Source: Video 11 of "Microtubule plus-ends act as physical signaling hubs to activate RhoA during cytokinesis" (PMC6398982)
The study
The authors use live TIRF microscopy, which lights only a thin layer next to the coverslip, to follow cytokinesis regulators in dividing Drosophila S2 cells flattened on concanavalin A-coated glass. They use drugs and RNAi to ask what controls where these proteins go.

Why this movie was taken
It is one of the wash-in experiments testing the contribution of Aurora B kinase. One S2 cell expresses Dm MKLP1-EGFP (Pavarotti, a kinesin-6 and part of the centralspindlin complex), shown in greyscale; brightness reports the amount of tagged protein near the coverslip. There is no microtubule or DNA channel in the movie. Binucleine 2, a Drosophila Aurora B inhibitor (40 µM), was added after anaphase onset by exchanging the medium, between 04:10 and 06:10; a "+ Binucleine 2" label is printed on later frames. Single panel, one frame every 10 s, clock in min:s, running from 00:00 to 12:40. The paper's related figure sets zero at anaphase onset; whether this clock does too is not certain. Scale bar 5 µm.

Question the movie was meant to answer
Does the distribution of Dm MKLP1 change after Aurora B is inhibited, and if so where and how soon?

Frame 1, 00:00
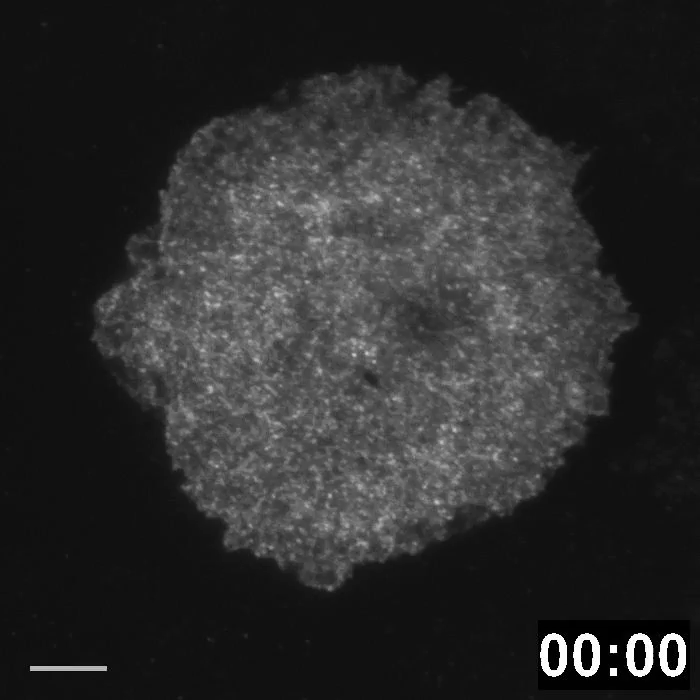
Pavarotti (Dm MKLP1) is the kinesin-6 motor of centralspindlin, which it forms with the RacGAP Tumbleweed (RacGAP50C). From other work, Cdk1 restrains the complex's microtubule binding until anaphase. It then bundles antiparallel microtubules in the midzone, gathers near microtubule plus ends and the equatorial cortex, and helps bring in the RhoGEF Pebble, which activates Rho1 for the contractile ring. Aurora B, the kinase of the chromosomal passenger complex, phosphorylates MKLP1 and favours its clustering and stable accumulation. Adding Binucleine 2 after anaphase onset asks whether an established pattern still needs that activity, and whether cortical and midzone pools depend on it equally.

For now the cell has not committed its MKLP1 to a division plane. Fine puncta, with a few short streaks, cover the whole adherent surface of this flattened cell, roughly 33 µm across, out to its ruffled margin, with no equatorial band and no furrow. The streaks may be motor on microtubules near the cortex, but without a tubulin channel that is a guess. The pattern fits metaphase or the first moments of anaphase; without a DNA channel I cannot tell which. The dim central patches are probably places where the membrane sits farther from the glass, or where organelles exclude the protein. This is the drug-free baseline.

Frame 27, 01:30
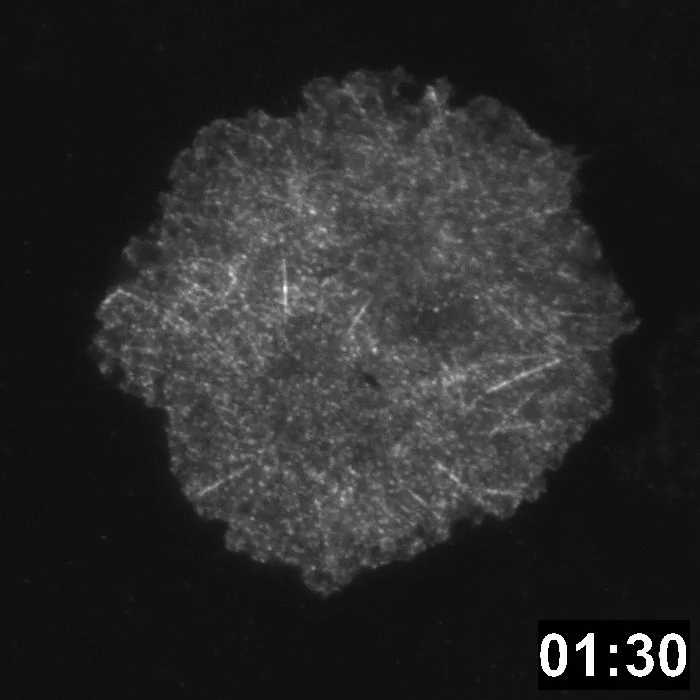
Pavarotti is moving from scattered puncta onto long filaments, almost certainly microtubules lying close to the cortex. Through 00:40 the adherent surface stayed mostly punctate. By 01:00 straight streaks had appeared, and by 01:30 there are more, up to about 5 µm long, many near the margin running roughly outward as astral microtubules would. One on the flank of the cell persists from 01:00, while others come and go within tens of seconds, as expected if microtubules grow, shrink or leave the TIRF layer.

The abrupt onset suggests that falling Cdk1 activity has released the motor to bind microtubules, which would place the cell in early anaphase; that is inferred, since microtubules newly reaching the cortex could also contribute. The punctate haze thins slightly, perhaps as motor is drawn onto filaments. The streaks are spread around the cell with no equatorial band or furrow, so binding precedes spatial selection here, before any drug.

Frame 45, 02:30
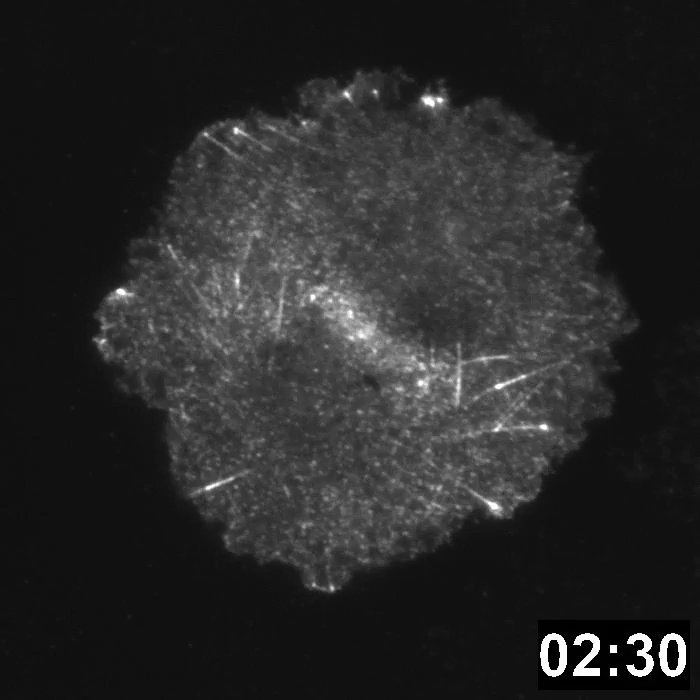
The cell has now chosen a division plane, with Pavarotti concentrating in one central band. The band is faint at 02:00, clear by 02:10 and brighter at each step to 02:30, when it is about 10 µm long and 2-3 µm wide. It lies between two dim zones, perhaps the separating chromosome masses, which supports anaphase. Its punctate texture in the TIRF layer suggests clusters at the equatorial cortex, though the lowest midzone bundles could contribute.

Meanwhile, motor gathers at the outer ends of several radial streaks and in bright foci at the margin, which appear from about 01:40. A plus-end-directed kinesin would collect this way on astral microtubules whose plus ends face outward. The punctate haze thins away from the band, consistent with motor being redistributed from a shared pool.

Equatorial and polar tip pools thus coexist, with no furrow yet. Aurora B probably favours the equatorial clustering, but no inhibitor has been added, so this is still baseline.

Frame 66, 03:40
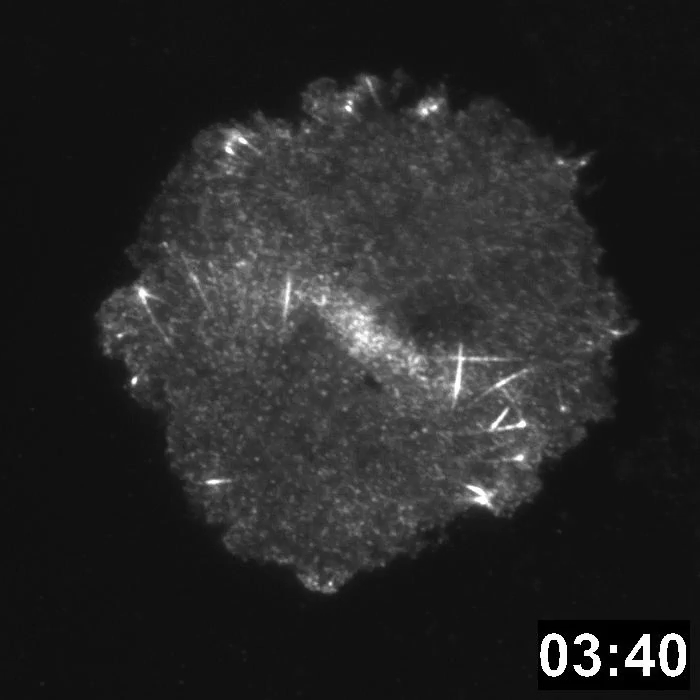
Pavarotti is consolidating at the equator: separate clusters are filling in to form a denser, more continuous band. The band keeps roughly its position and 9-10 µm length from 02:30 to 03:40, so the cell seems to be loading a chosen site rather than still searching for one.

Long-lived filaments are also gaining motor beside the band. One about 4 µm long at its end persists throughout and brightens, and another at the opposite end is clearer by 03:10. Such persistence suggests stabilised or bundled microtubules, perhaps crosslinked by centralspindlin itself. Several outer streaks instead shorten into bright stubs or foci, probably through microtubule shrinkage or motor collecting at plus ends.

The haze over both flanking regions keeps thinning, consistent with recruitment from a shared pool, though bleaching may contribute. Many streaks I grouped as polar actually lie beyond the band's ends, nearer the equatorial flanks. No furrow is visible, and the drug has not yet been added.

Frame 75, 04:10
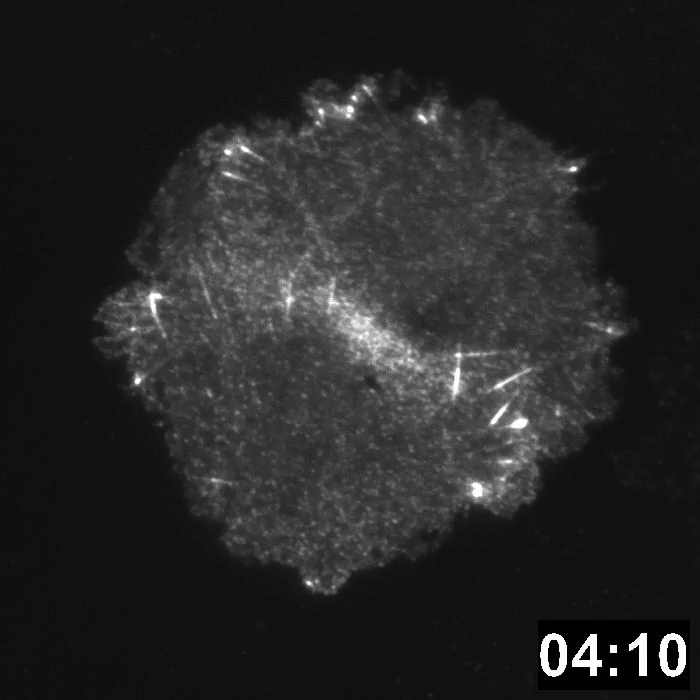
Pavarotti holds its equatorial band while the motor on individual microtubules keeps turning over. The band stays in place at about the same length and brightness from 03:40 to 04:10, so loading seems to have slowed to a near-steady state.

Beyond the band's ends, motor is condensing: one streak shortens into a club-shaped focus, and a neighbouring pair merges into a compact spot at the margin. Plus-end-directed motor piling up at tips, or shrinking microtubules, could each do this. A streak far from the band fades after 03:50, yet several other marginal foci persist, so loss there is not general.

Filaments at the band's ends differ. One remains bright with slight shortening; the opposite one dims after 03:50, and a nearby one flickers, so the stabilisation I suggested is not uniform.

No furrow is visible. This is the last baseline before drug addition: fading of single filaments afterwards would not by itself show Aurora B dependence, whereas loss of the band or of many foci together would be more telling.

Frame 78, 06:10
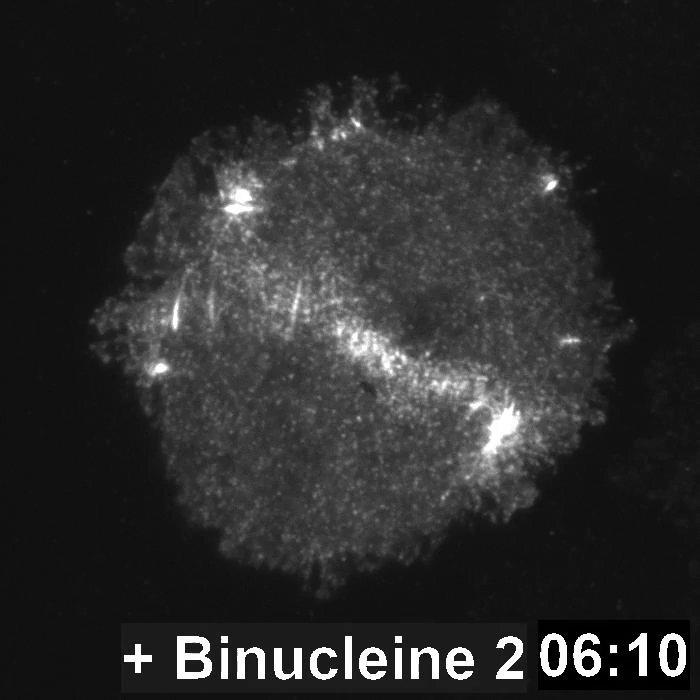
Pavarotti is still enriched at the equator at the first time point labelled with Binucleine 2. The band is brighter and extends toward one flank, and the bright motor outside its centre has roughly doubled since 04:10, so the plateau was at most a pause. On that flank, a dense, spiky mass about 3.5 µm long has replaced several separate filaments and foci. It probably formed as plus-end clusters and their microtubules gathered, helped by centralspindlin crosslinking.

The cortex seems to be pulling in as well. Toward the opposite flank, foci lie about 1.5-2 µm farther in, and dark gaps have opened in the adherent surface beside them, where membrane has probably lifted off the glass. Contraction driven by Rho1 near the foci could do this, though the medium exchange could also disturb adhesion. The outline is not indented into a clear furrow.

Away from the equator, the lower marginal focus is gone and the upper group is much dimmer, although one compact focus persists. An untreated companion cell also loses its polar foci over several minutes while keeping equatorial ones, so this loss need not be a drug effect. The equatorial clusters may have formed before inhibition, so their presence does not yet show independence from Aurora B.

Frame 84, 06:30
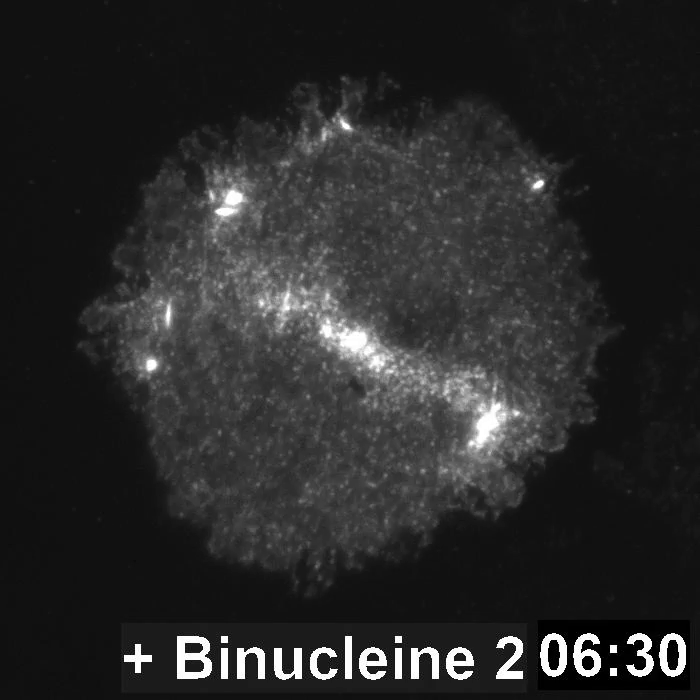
Pavarotti is still concentrating in the middle of the band, but the pool of motor outside it has already begun to drain. The band's centre, granular at 06:10, gains a bright clump at 06:20 that is denser by 06:30, about 1.5 µm across. Motors converging on plus ends, or existing clusters merging, could build it. The rest of the band persists, and there is no clear furrow.

Outside the centre, bright signal falls by about a quarter in these 20 s. The paired foci lose nearly a fifth of their signal as their surrounding haze thins, while the spiky flank mass changes less, though it is too bright in places for small losses to show. What looks like tightening is therefore partly loss. The whole cell also shifts by about 0.7 µm, so movement of foci over this step is not cortical flow.

The fall begins within 20 s of the first drug-labelled frame, whereas foci as a whole were steady before the exchange. That makes an early drug effect possible, but turnover or a small focus change could contribute over so short a time. All the main foci are still present.

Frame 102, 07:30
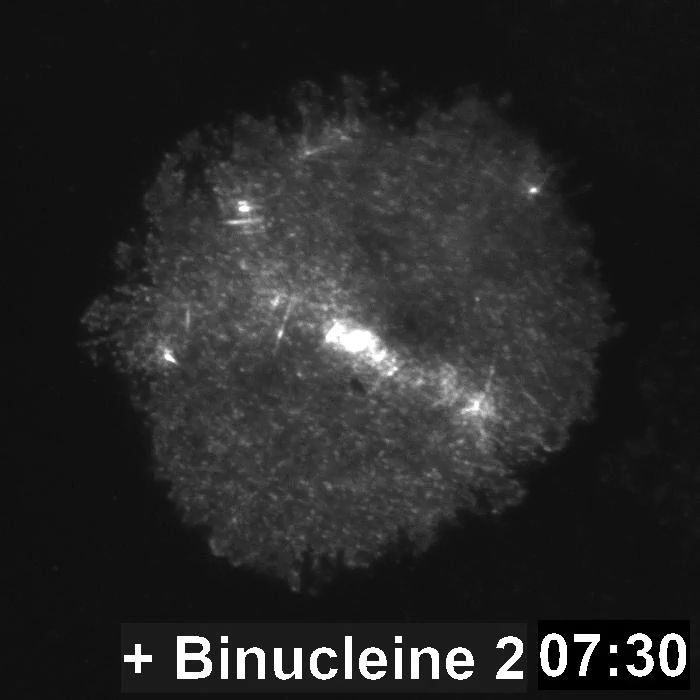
Pavarotti is now separating into pools that behave differently: tip-associated foci drain together while the centre of the band becomes denser. Bright signal outside the centre falls by about 70% in this minute, continuing the decline from 06:10, while the haze over the polar regions hardly dims; bleaching therefore cannot explain it. The flank mass loses about a third, mostly after 07:00, to leave a small star-shaped remnant. Meanwhile the brightest core of the band nearly doubles in area, to about 3-4 µm long. Signal summed over the whole central region barely changes, so compaction of motor already at the equator may explain much of this.

The upper marginal group gives way to a thin streak, and the bar in the pair of foci becomes longer and fainter, as if motor were less clustered and spread along microtubules. I tentatively link this joint loss to Aurora B inhibition. In a companion cell given a Polo inhibitor, equatorial foci outlast the exchange by minutes, so changing the medium does not by itself strip them. Microtubules leaving the TIRF layer remain possible.

Several foci also move 0.5-1.3 µm toward the cell centre while the cell as a whole hardly shifts. Near one equatorial flank the adherent surface retracts and its dark gaps widen, so cortical contraction probably continues there. No clear furrow is visible.

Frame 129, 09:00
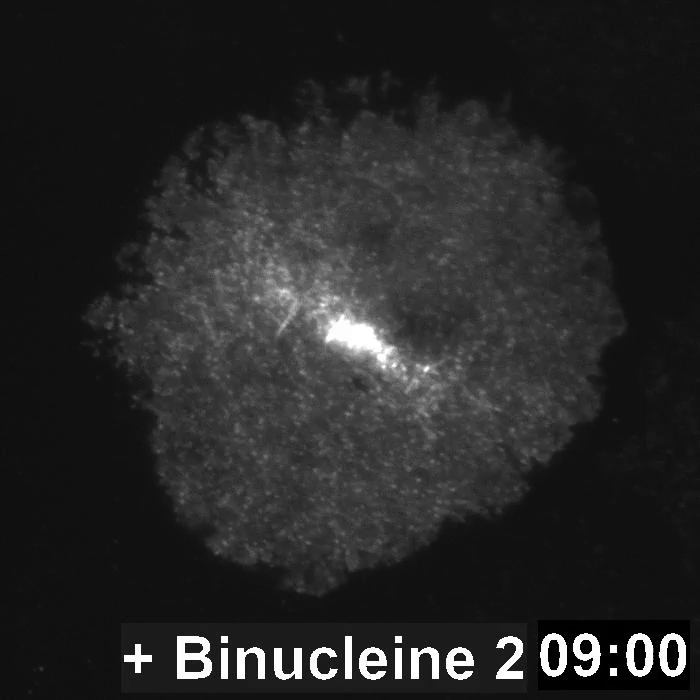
Pavarotti has now lost essentially all of its peripheral tip-bound pool, while the central cluster holds. The losses are staggered: the marginal focus far from the band fades by about 08:00, the one near the opposite margin by about 08:10-08:20, and the paired foci break into faint streaks that flicker until 08:50 and are absent at 09:00. The star-shaped flank remnant disperses too, so the band shortens by roughly 2-3 µm on that side.

This near-complete loss, about 3-5 min after drug addition, strengthens the case that tip accumulation needs continuing Aurora B activity. The equatorial foci are the telling ones, since an untreated companion cell keeps equatorial foci well past this stage but prunes polar ones. Brief streaks still appear beside the band, so some motor can bind microtubules but builds no lasting foci. Reduced clustering would explain this: in flies, Aurora B phosphorylation of Pavarotti is proposed to release centralspindlin from 14-3-3 (PMC7021487). Microtubule loss is less likely, because a companion cell with labelled tubulin keeps many microtubules near the cortex under Binucleine 2.

The adherent area is smallest at about 08:00, some 6% below that at 04:10, then begins to recover, as if contraction eases once the foci have gone. The central clump, about 4 µm long, probably persists on midzone overlaps. No furrow is visible.

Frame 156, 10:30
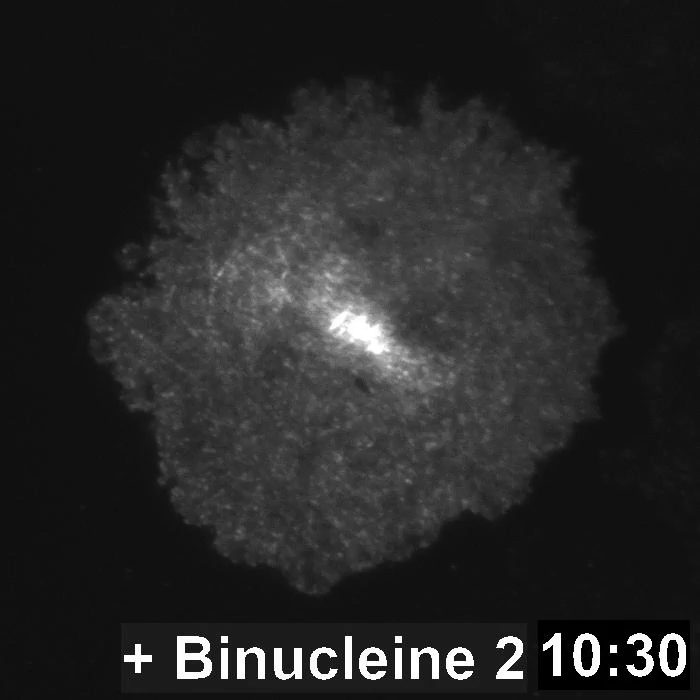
Pavarotti's central pool outlasts the tip pools but now starts to loosen, while no peripheral foci re-form. At 09:00 the cluster was a solid clump. Its brightest core shrinks gradually from about 09:30 and is about a third smaller by 10:30, when it looks less dense and resolves into short bars lying across the band, roughly along the expected spindle axis. That arrangement suits motor held on midzone microtubule bundles, supporting the earlier guess about overlaps. Modest motor loss or bundles spreading apart could each explain the loosening.

On both sides of the cluster, discrete granules give way to a smoother haze by about 09:30. Toward one flank the haze contains faint, fine filaments that change from frame to frame. Motor can therefore probably still bind microtubules near the equator without condensing into bright foci, as expected if Aurora B promotes clustering more than binding itself; slight defocus, strongest at 09:40, exaggerates the smoothing.

The adherent surface keeps re-spreading: its margin advances again and its dark gaps near that flank shrink. This fits cortical contraction relaxing after the loss of the foci, though neither Rho1 nor myosin is imaged here. There is still no visible furrow.

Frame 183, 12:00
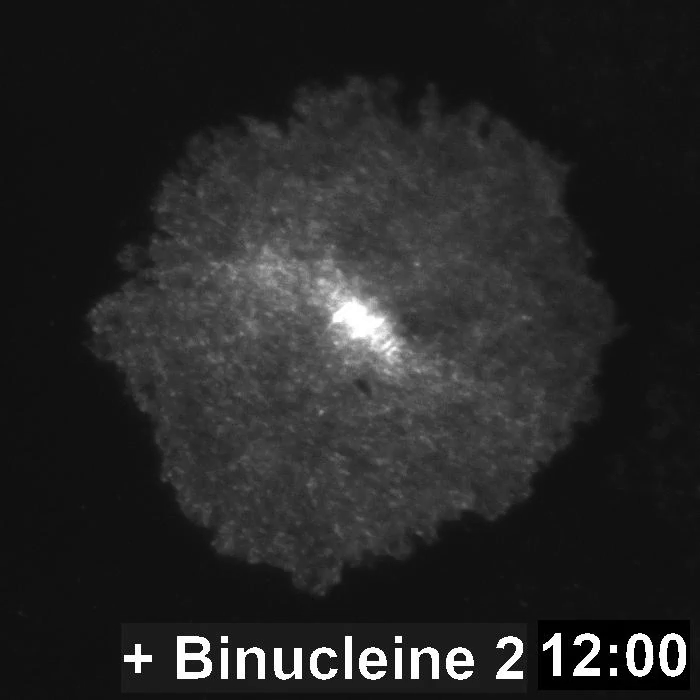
Pavarotti's central pool is partly lost but then settles, about 6-8 min after Binucleine 2 was added. The loosening seen at 10:30 continues to about 11:20, with the cluster becoming shorter and broader, and then levels off. By 12:00 its bright signal is about a third below that at 09:00, although the core remains dense. At 12:00 one end resolves into a row of short parallel bars lying across the band, as expected for motor on neighbouring midzone bundles. Antiparallel overlaps may retain motor already loaded there, or trap it without needing much Aurora B activity; residual kinase activity is also possible. The central pool is thus less sensitive than the tips, but not clearly unaffected.

Beside the cluster, the broad haze on one flank narrows into a fainter strip along the equator, mostly after 11:10, and the opposite extension thins. Weakly bound motor may be leaving, or its microtubules may be drawing together. No bright peripheral foci return, so the tip pool shows no recovery under the drug.

The gaps in the adherent surface near the flank that lost its foci have largely closed, so the membrane there has settled back on the glass. The cell still has no visible furrow, although this view of the adherent surface could miss ingression higher up.

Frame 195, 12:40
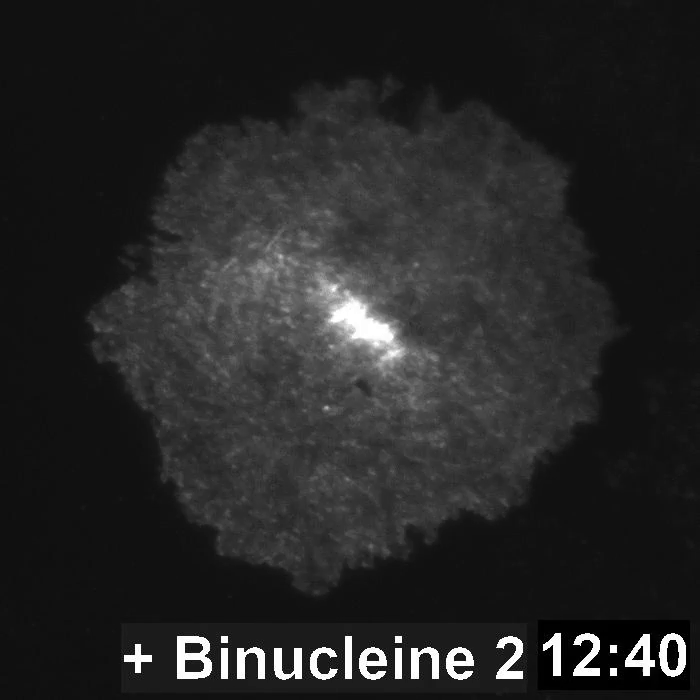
Pavarotti ends the movie with a retained central pool and no rebuilt tip pool, 6.5-8.5 min after Binucleine 2 was added. From 12:00 to 12:40 the cluster stays in place at roughly 4-5 µm long with steady brightness, and the parallel bars at one end blend into an uneven mass, perhaps because midzone bundles draw together or shift within the TIRF layer.

Toward one flank, a thin filament about 2 µm long appears by 12:20, is weaker at 12:30 and is clear again at 12:40, without a bright tip. This supports the idea that motor can still decorate microtubules near the equator but no longer condenses at their ends.

The movie therefore suggests that tip accumulation needs continuing Aurora B activity, whereas the established central pool is less sensitive. Companion cells support this: without the drug, equatorial foci persist for many minutes; after a Polo inhibitor is washed in they also persist; and under Binucleine 2, labelled microtubules remain near the cortex. A vehicle-only wash-in and tubulin in this same cell are still missing. No furrow is visible at the adherent surface.

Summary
Pavarotti, the kinesin-6 of centralspindlin, binds microtubules, moves toward plus ends when joined to its RacGAP partner (PMC4838857), and helps direct Rho1 activation at the equator; Aurora B is known to favour its clustering. Here the motor began as puncta across the adherent surface (00:00). It decorated filaments, probably microtubules, from about 01:00, suggesting release from Cdk1 inhibition. An equatorial band appeared at 02:00-02:10 and consolidated by 03:40, alongside foci at the outer ends of streaks.

Binucleine 2 arrived between 04:10 and 06:10. At 06:10 the band and equatorial foci were brighter than before, and the adherent surface had begun to retract beside the foci. Bright motor outside the band's centre then fell continuously, by about half at 07:00 and over 90% at 09:00, while the band's core became denser. The adherent surface re-spread after the foci had gone. A compact central cluster, probably on midzone overlaps, lost about a third of its bright signal between 09:00 and 11:20 and then held to 12:40. Faint filaments still appeared near the equator, but without bright tips. No furrow was visible at the adherent surface.

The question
Largely answered. Yes, the distribution changes: tip-associated MKLP1 disappears and the equatorial band contracts to a central cluster. Frames 04:10 and 06:10 show foci before and soon after the drug, 06:30 and 07:30 show them draining, and 09:00 and 12:40 show their lasting absence. Loss was measurable by 06:30, at most 2.3 min after addition, half complete by about 1-3 min and nearly complete by 3-5 min; the medium-exchange gap prevents tighter timing. Steady polar haze and the denser core argue against bleaching. An untreated companion cell prunes polar foci but keeps equatorial ones, a companion Polo-inhibitor wash-in leaves equatorial foci in place, and a companion Binucleine 2 cell keeps microtubules near the cortex. Loss of equatorial foci is therefore best explained by their need for continuing Aurora B activity. Loss of polar foci could be normal pruning, and narrowing of the band occurs in normal late anaphase (PMC4838857). This is one cell, without a vehicle-only wash-in.

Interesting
1. Filament binding preceded equatorial selection by about a minute (01:00 versus 02:00-02:10). Microtubule binding and spatial selection may be separate steps. I am confident of the order, less of the cause. Imaging MKLP1 with tubulin and an Aurora B activity sensor, with inhibitor added before anaphase, would test this.

2. Foci lay 1.5-2 µm farther inward at 06:10 and several moved another 0.5-1.3 µm by 07:30, while gaps opened in the adherent surface beside one flank. The adherent area was smallest at about 08:00 and recovered as the foci disappeared. Rho1-driven contraction at the foci, relaxing when they are lost, would fit; disturbance by the exchange could contribute. The movement is fairly certain, the mechanism a guess. Co-imaging myosin, with and without Rho kinase inhibition and with a vehicle-only exchange, would distinguish these.

3. The retained cluster resolved into parallel bars across the band at 10:30 and 12:00. Antiparallel overlaps may hold motor with little Aurora B activity, or simply trap motor loaded earlier. I am confident of partial retention, moderately of the midzone identity. FRAP under the drug, with tubulin and Feo (the fly PRC1) labelled, would separate exchange from trapping.

